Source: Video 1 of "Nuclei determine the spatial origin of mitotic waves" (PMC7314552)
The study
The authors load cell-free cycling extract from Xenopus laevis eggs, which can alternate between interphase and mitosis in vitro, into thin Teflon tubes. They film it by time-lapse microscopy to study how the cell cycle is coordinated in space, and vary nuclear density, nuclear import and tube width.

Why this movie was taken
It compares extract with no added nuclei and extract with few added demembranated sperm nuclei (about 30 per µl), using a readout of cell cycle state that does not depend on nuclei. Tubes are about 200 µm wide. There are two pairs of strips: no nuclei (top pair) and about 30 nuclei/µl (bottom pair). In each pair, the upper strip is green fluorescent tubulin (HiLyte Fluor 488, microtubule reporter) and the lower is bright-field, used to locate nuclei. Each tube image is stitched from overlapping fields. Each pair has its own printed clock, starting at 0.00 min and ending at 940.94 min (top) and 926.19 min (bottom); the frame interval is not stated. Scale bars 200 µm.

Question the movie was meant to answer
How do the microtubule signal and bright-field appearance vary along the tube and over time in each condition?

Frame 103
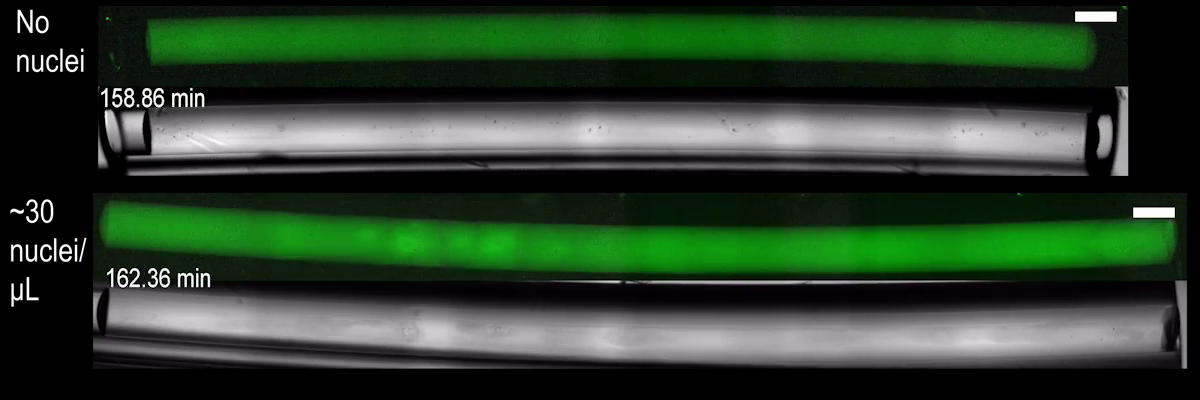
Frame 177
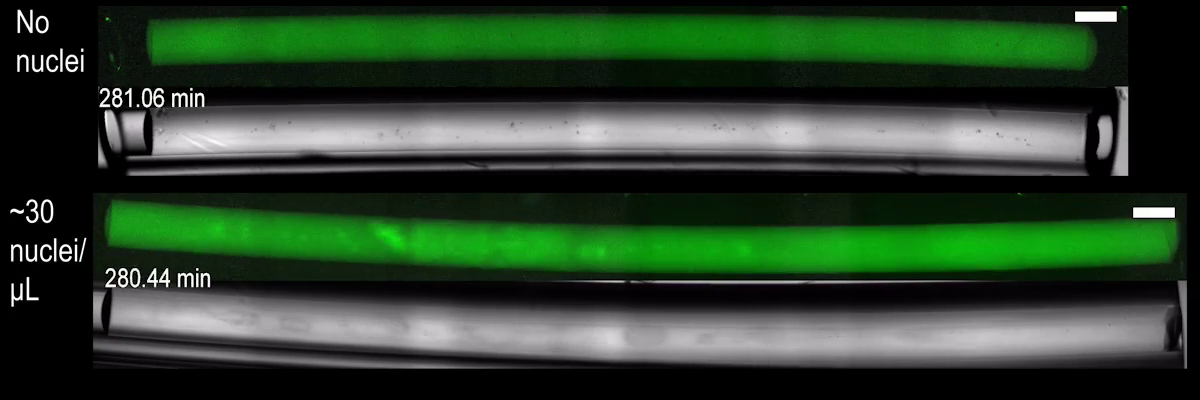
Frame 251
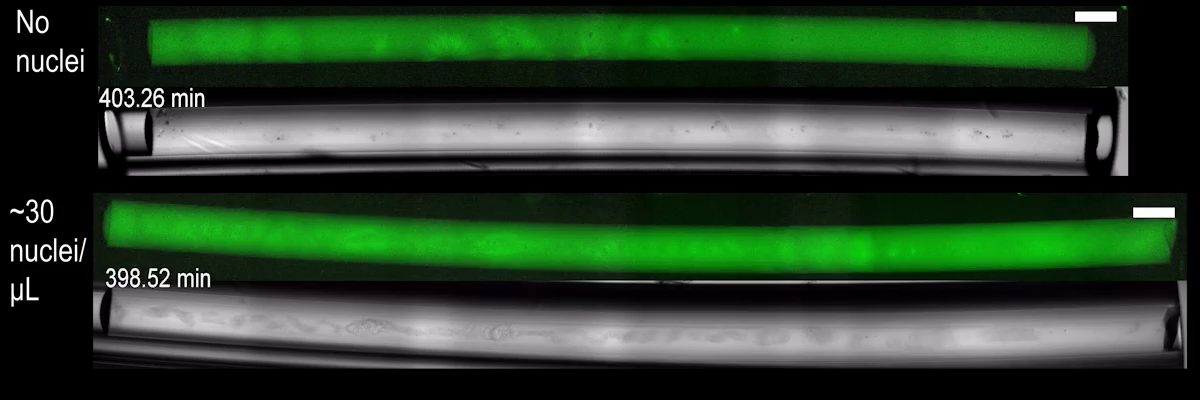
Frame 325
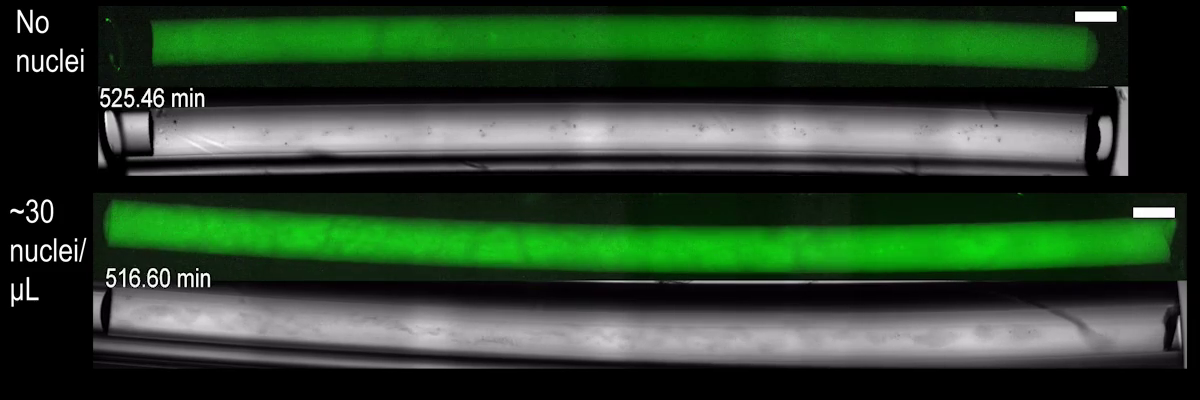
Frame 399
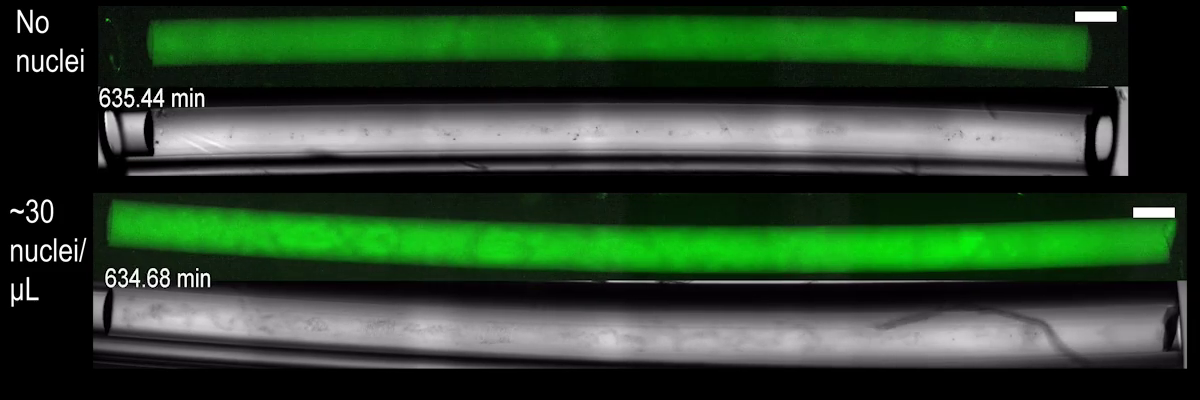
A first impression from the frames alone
Interphase territories get smaller over successive cycles, as in reductive cleavage without cell membranes. Seen: tubulin patches are few and roughly 100 µm or more long at 159-162 min, form a row at about 100-130 µm spacing near 288 min, and become a crowded mosaic of roughly 50-80 µm patches by 742-768 min (rough estimates from the scale bar). Bright-field bodies shrink in parallel, from about 100-200 µm at 210-314 min to small dark spots of a few tens of µm at 716-768 min. Known: egg extract can organise into cell-like compartments that divide when sperm supplies centrosomes. Inference: each mitotic wave probably subdivides a fixed cytoplasmic volume, so the same front crosses ever smaller units. The notes follow fronts and the spread of centres but not territory size. Size against cycle number would show whether division halves territories or they settle at a size set by aster competition.

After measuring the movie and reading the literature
Extract territories become finer early, then stop shrinking
In one tube of frog egg extract with a few sperm nuclei, microtubule patches spread outwards and became finer over the first two or so local cell cycles, then stayed about the same size; clean halving was seen in only 2 of 6 wide new territories, and membrane-free division of such territories was already known.

Frog egg cytoplasm can organise itself into cell-like territories without membranes. The first reader proposed that in this sperm-containing tube the territories become smaller with successive cycles. I straightened the tube, removed repeated frames, traced eleven mitotic fronts and compared the pattern at matched times after each front.

The tests that went against the claim come first. Shrinkage does not continue: patches at cycles 8-9 are already about as small as in the final mosaic, and cycles 10-11 are slightly coarser. Clean splitting is rare. Following walls from one cycle to the next, 2 of 11 first-generation territories split (283 into 141 and 137 µm; 332 into 146 and 195 µm), or 2 of 6 among the wide ones, and the same rule gave 6 apparent splits of 27 matched in the no-nuclei tube. I therefore do not claim that each mitosis divides a territory.

What is left is an early fall. A cone of pattern spreads outwards from two central sites, adding wide territories at its edge. Counting generations locally, patch width went from 81 to 62 to 55 µm and then stayed between 53 and 64 µm. In nine mostly separate windows, 7 fell between generations 0 and 2, with a median ratio of 0.88 (0.56-1.03); 5 of 7 then rose by generation 5. Unpatterned extract outside the cone also gives 78-95 µm, so width alone does not mark the first generation. The plateau may be partly blur, since the paper used a 5x objective at fixed z.

In bright-field, dark bodies away from the original sites become smaller, but the textured masses at those sites enlarge, so the two channels do not shrink wholly in parallel.

The other tubulin movie, at high nuclear density, shows a compatible fall from 62 to about 37 µm and then no steady trend, but could not be phase-matched. The GFP-NLS movies cannot test territories.

The likeliest cause is multiplication and outward spread of sperm-derived organisers, followed by a size limit. Neither step was tested, because centrosomes, DNA and membranes are not labelled. The source paper uses this movie for wave origin, speed and period, and I found no territory size there. The general biology is already in print: Afanzar and colleagues counted dividing compartments against cycle number, and a later Nature study reports division, a characteristic size and dependence on cycle length. The remaining addition is a weak size history in one sparse tube.

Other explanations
1. Continued halving hidden by blur and overlap: about 15%. For: centres per mm reach 15-20 late in most zones. Against: unpatterned zones give 9-15 per mm by noise; FWHM does not fall after generation 2.

2. Early wide territories are an effect of the low-contrast cone edge, not of later division: about 10%. For: extract outside the cone gives 78-95 µm, the control gives apparent splits (6 of 27 matched), and generation 0 was defined by edge boundaries. Against: two clean full-width halvings with walls kept.

3. Time since mitotic exit explains small patches: about 5%. Cycles 6-7 do become finer within a cycle (83-88 to 58-59 µm; 75 to 47 µm), so phase contributes, but matched-phase values still differ between early and later cycles.

4. Spontaneous compartments without sperm, only synchronised by the front: about 5%. Afanzar et al. report that only sperm-associated compartments divide.

5. Scaling, bleaching or stitching: under 3%; omitting the flat field changes little.

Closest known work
Nearest: PMC7755385 (Afanzar 2020; relevant passages opened). Sperm nuclei and their cell-like compartments in cycling egg extract generally divide at each mitosis, counted against cycle number (Fig 1D legend), with 1.71-fold nuclear increase per cycle; compartments with added centrosomes also divide. Same: membrane-free division, microtubule label, mitotic waves. Differs: flat well, counts, not patch size.

PMC12979205 (Nature 2026; passages opened): compartments divide over multiple cycles and oscillate around a characteristic size; longer cycles give larger compartments; centrosome-only asters progressively fill the volume. Differs: geometry and direct mechanism tests.

PMC7839252 (Cheng and Ferrell 2019): could not be opened; its multiple rounds of compartment division are known here only through the review PMC8465277 (passage opened).

Left as new: only a size-by-local-generation curve in one sparse tube, with weak statistics.

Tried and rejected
One-dimensional minima spacing across the tube was not monotonic: median 324, 283, 273, 200, 234, 317, 283, 259, 212, 176 µm for cycles 4-13; new edge territories mix with old ones and later pattern is two-dimensional. Autocorrelation secondary peaks were too noisy and blob counts had a high noise floor. Bright-field texture extent was erratic. The Fig 1 video 2 scale was wrong in a check and redone in a check. Automatic nuclear counting in Fig 2 video 1 detected noise. My earlier wording, that each new territory splits, was dropped after the lineage count.

